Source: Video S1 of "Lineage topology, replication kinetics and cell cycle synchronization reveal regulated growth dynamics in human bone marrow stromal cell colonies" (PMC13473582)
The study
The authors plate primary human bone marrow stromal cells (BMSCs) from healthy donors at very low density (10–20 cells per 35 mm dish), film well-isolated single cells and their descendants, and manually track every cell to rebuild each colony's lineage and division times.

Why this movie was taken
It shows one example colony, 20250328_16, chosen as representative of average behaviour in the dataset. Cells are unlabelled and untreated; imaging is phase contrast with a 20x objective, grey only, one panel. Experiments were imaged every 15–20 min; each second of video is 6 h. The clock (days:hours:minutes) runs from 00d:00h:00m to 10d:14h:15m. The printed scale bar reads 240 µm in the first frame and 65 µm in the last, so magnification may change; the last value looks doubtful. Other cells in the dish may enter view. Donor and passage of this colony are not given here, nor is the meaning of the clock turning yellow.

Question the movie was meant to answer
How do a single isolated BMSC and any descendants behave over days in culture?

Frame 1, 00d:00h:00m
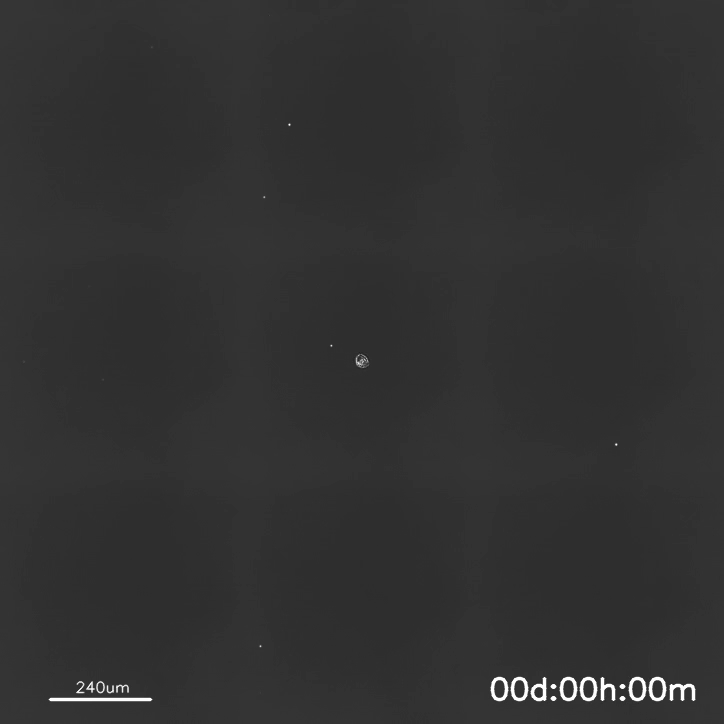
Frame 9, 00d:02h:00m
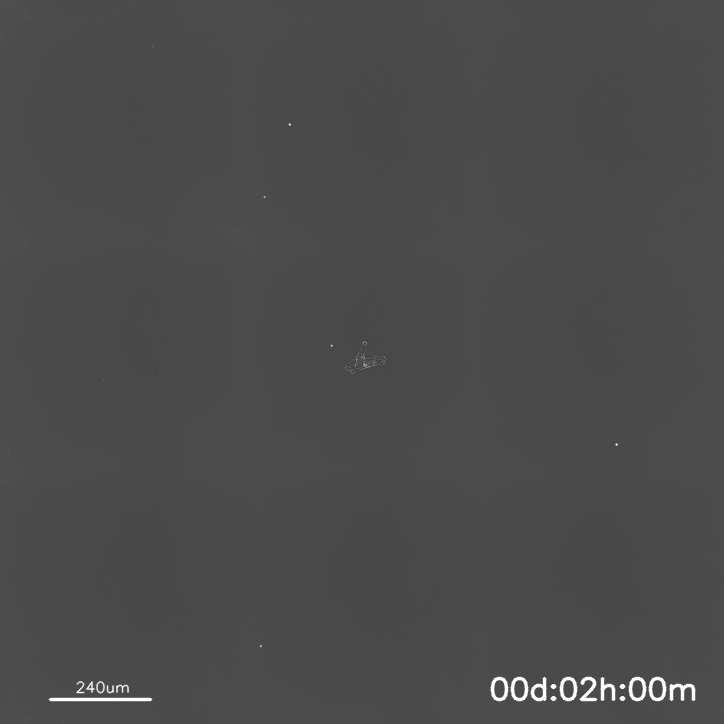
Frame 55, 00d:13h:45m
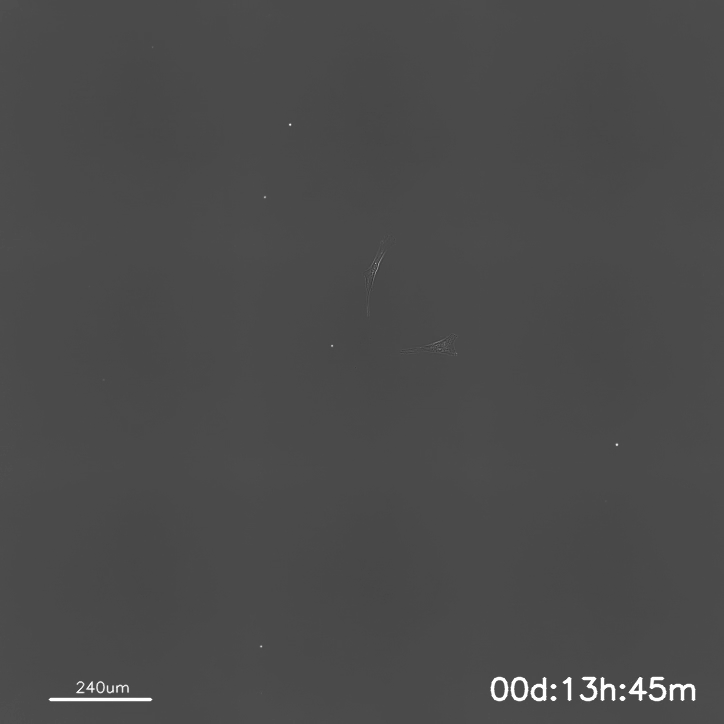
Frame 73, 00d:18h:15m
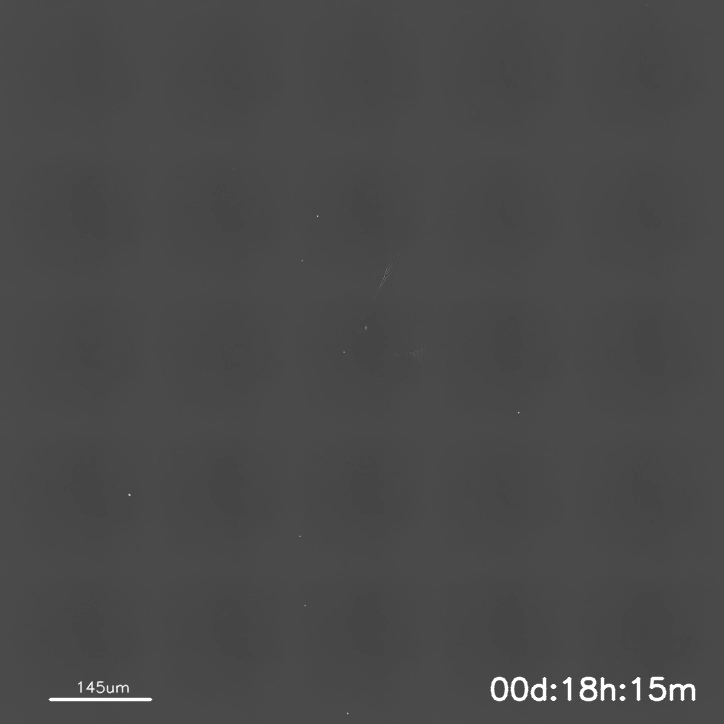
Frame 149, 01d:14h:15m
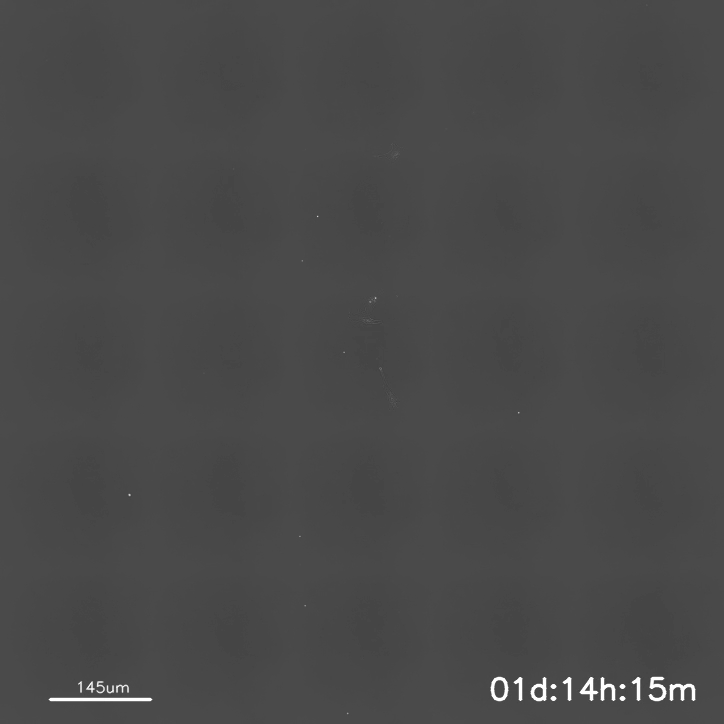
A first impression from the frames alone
Abrupt halving of the cell cycle after the first generation. Seen: the founder is compact at 0h; its two descendants divide at about 26 and 28 h, and the next rounds follow after only about 12-17 h, several ending in visible doublets. Inference: the first cycle carries a plating or isolation delay, and descendants inherit a shortened G1. A single step down, instead of a gradual acceleration, would suggest a switch in state or memory. It depends on 0h being the founder's mitosis.

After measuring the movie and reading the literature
One colony's slow first cycle, already plotted
In this filmed colony the first two daughter cells took about 27 hours to divide and their four daughters about 15 hours, a drop the paper already plots and which its 32 colonies do not show on average.

The tests that matter came out against the reader's interpretation or could not be run. The reader said it would be refuted if other colonies lacked a long first cycle. Fig. S5 shows that, over 32 colonies, mean division time is flat from generation 1 to 2 (about 0.81 and 0.80 of the colony mean) and then rises. About 2 of 32 colonies start clearly above 1.1. Whether time is saved in G1, whether a state is inherited, and whether replating restores the long cycle cannot be tested in this movie.

The observation itself stands, for one colony. A single round cell splits at clock zero and its daughters part within about 8 hours. The paper sets t=0 at the founder's mitotic rounding, so the first timed cycle runs from birth to division. Read from the on-screen clock, the daughters (2 of 2) divide at 25.75 and 28.25 h. The next four mitoses come at about 39.75, 40.25, 43.75 and 45.5 h. The mean falls from 27.0 to 15.3 h, a factor of 1.76. The event near 40.25 h lies in a cell overlap and is the weakest. The authors' tree agrees: two slow links, then four faster ones. Only one generation-3 cell was timed with its parent (14.5 h). The tree's later links mix fast and slow, so a lasting step is not shown.

The cause is open. The likeliest account is one slow sister pair within ordinary, correlated variation. Outlier colonies above 1.4 times their mean are about as common at generation 2 as at generation 1 (about 2 of 32 each). The main rival is an after-effect of trypsin, which the authors suggest in the S5 caption. It would have to be founder-specific: of five same-experiment colonies, three have ordinary first links, one is slow in both generations, and only this one is slow then fast. Inherited p21 in another human line makes such carry-over possible, but nothing here measures it.

The finding is in the source paper: Fig. S3 draws it, and Fig. S5 plots and comments on such drops. This colony's 27.0 h over its mean of 17.89 h gives 1.51, beside the highest S5 point, so it is probably that curve (inference). If so, the 'representative' movie is atypical in its first generation. The nearest other paper reports a long first growth phase in the plated stromal cell itself, one generation earlier than here. What is left as new is only the six cell timings and the same-experiment comparison.

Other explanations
1. Founder-specific after-effect of trypsin or plating, carried through its mitosis into both daughters (the authors suggest trypsinisation): about 40%. For: sister similarity and recovery after one generation; inheritance of p21 and correlated sister G1 in hTert-RPE1. Against: every plated founder was handled alike, yet the 32-colony mean shows no drop, and of the five same-experiment colonies _02, _06 and _11 have teal/green first links. _12 is also blue at k=1 but stays mostly blue at k=2, so it shows slowness without a drop. Thus 1 of 5 shows slow-then-fast. Localisation to G1 is untested.
2. A general switch to a faster state after the first generation (the reader's reading): under 3%. The reader's own refutation test came out against it: mean tau_k over colony mean is about 0.81 at k=1, 0.80 at k=2, rising to about 1.04 at k=6. In Fig. 6, four of six colonies have first plateaus of about 11-14 h and two of about 17-20 h.
3. A dish-wide disturbance in the first day: about 5%. Against: the same-experiment colonies differ. Not excluded, because colonies need not have started dividing at the same moment.
4. Artefact (two cells at the start, missed division, clock error): under 3%. Against: single round cell, both daughters followed, clock read directly, independent tree agrees.

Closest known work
PMC13473582 (source, opened): nearest, and the same colony. Fig. S3 draws the slow-then-fast links and Fig. S5 plots and comments on the k=1 to k=2 drop. Left as new: only the hours for these six cells and the comparison with same-experiment trees, which is a reading of its figures.
PMC6447157 (Rennerfeldt 2019, passages opened): nearest other paper. Human BMSC first-generation cells had an unusually long growth phase, most not dividing until about 1 day after plating. It differs because that is the plated cell; here it is the daughters of a founder that had already divided.
PMC5364389 (passages opened): hTert-RPE1, p21 inherited through mitosis and sisters correlated in G1 length. A possible mechanism only.
Staudte 1984, cited by the source for trypsinisation: not opened.

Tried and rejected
- Timing by frame number: rejected, the clock skips.
- Automatic bright-blob detection of mitoses: failed, swamped by clock digits; timings are by eye.
- Two cells at the start: rejected.
- Matching the S5 curve by colour order: not trusted; ratio used and marked as inference.
- Video S2 as a test of first-cycle length: cannot give one.
- My earlier preference for a founder-specific after-effect: lowered, because k=2 has about as many outlier colonies as k=1 and only 1 of 5 same-experiment colonies shows the drop.
- Not run: statistics on the underlying division times (not available here), full tracking of generations 3-5.

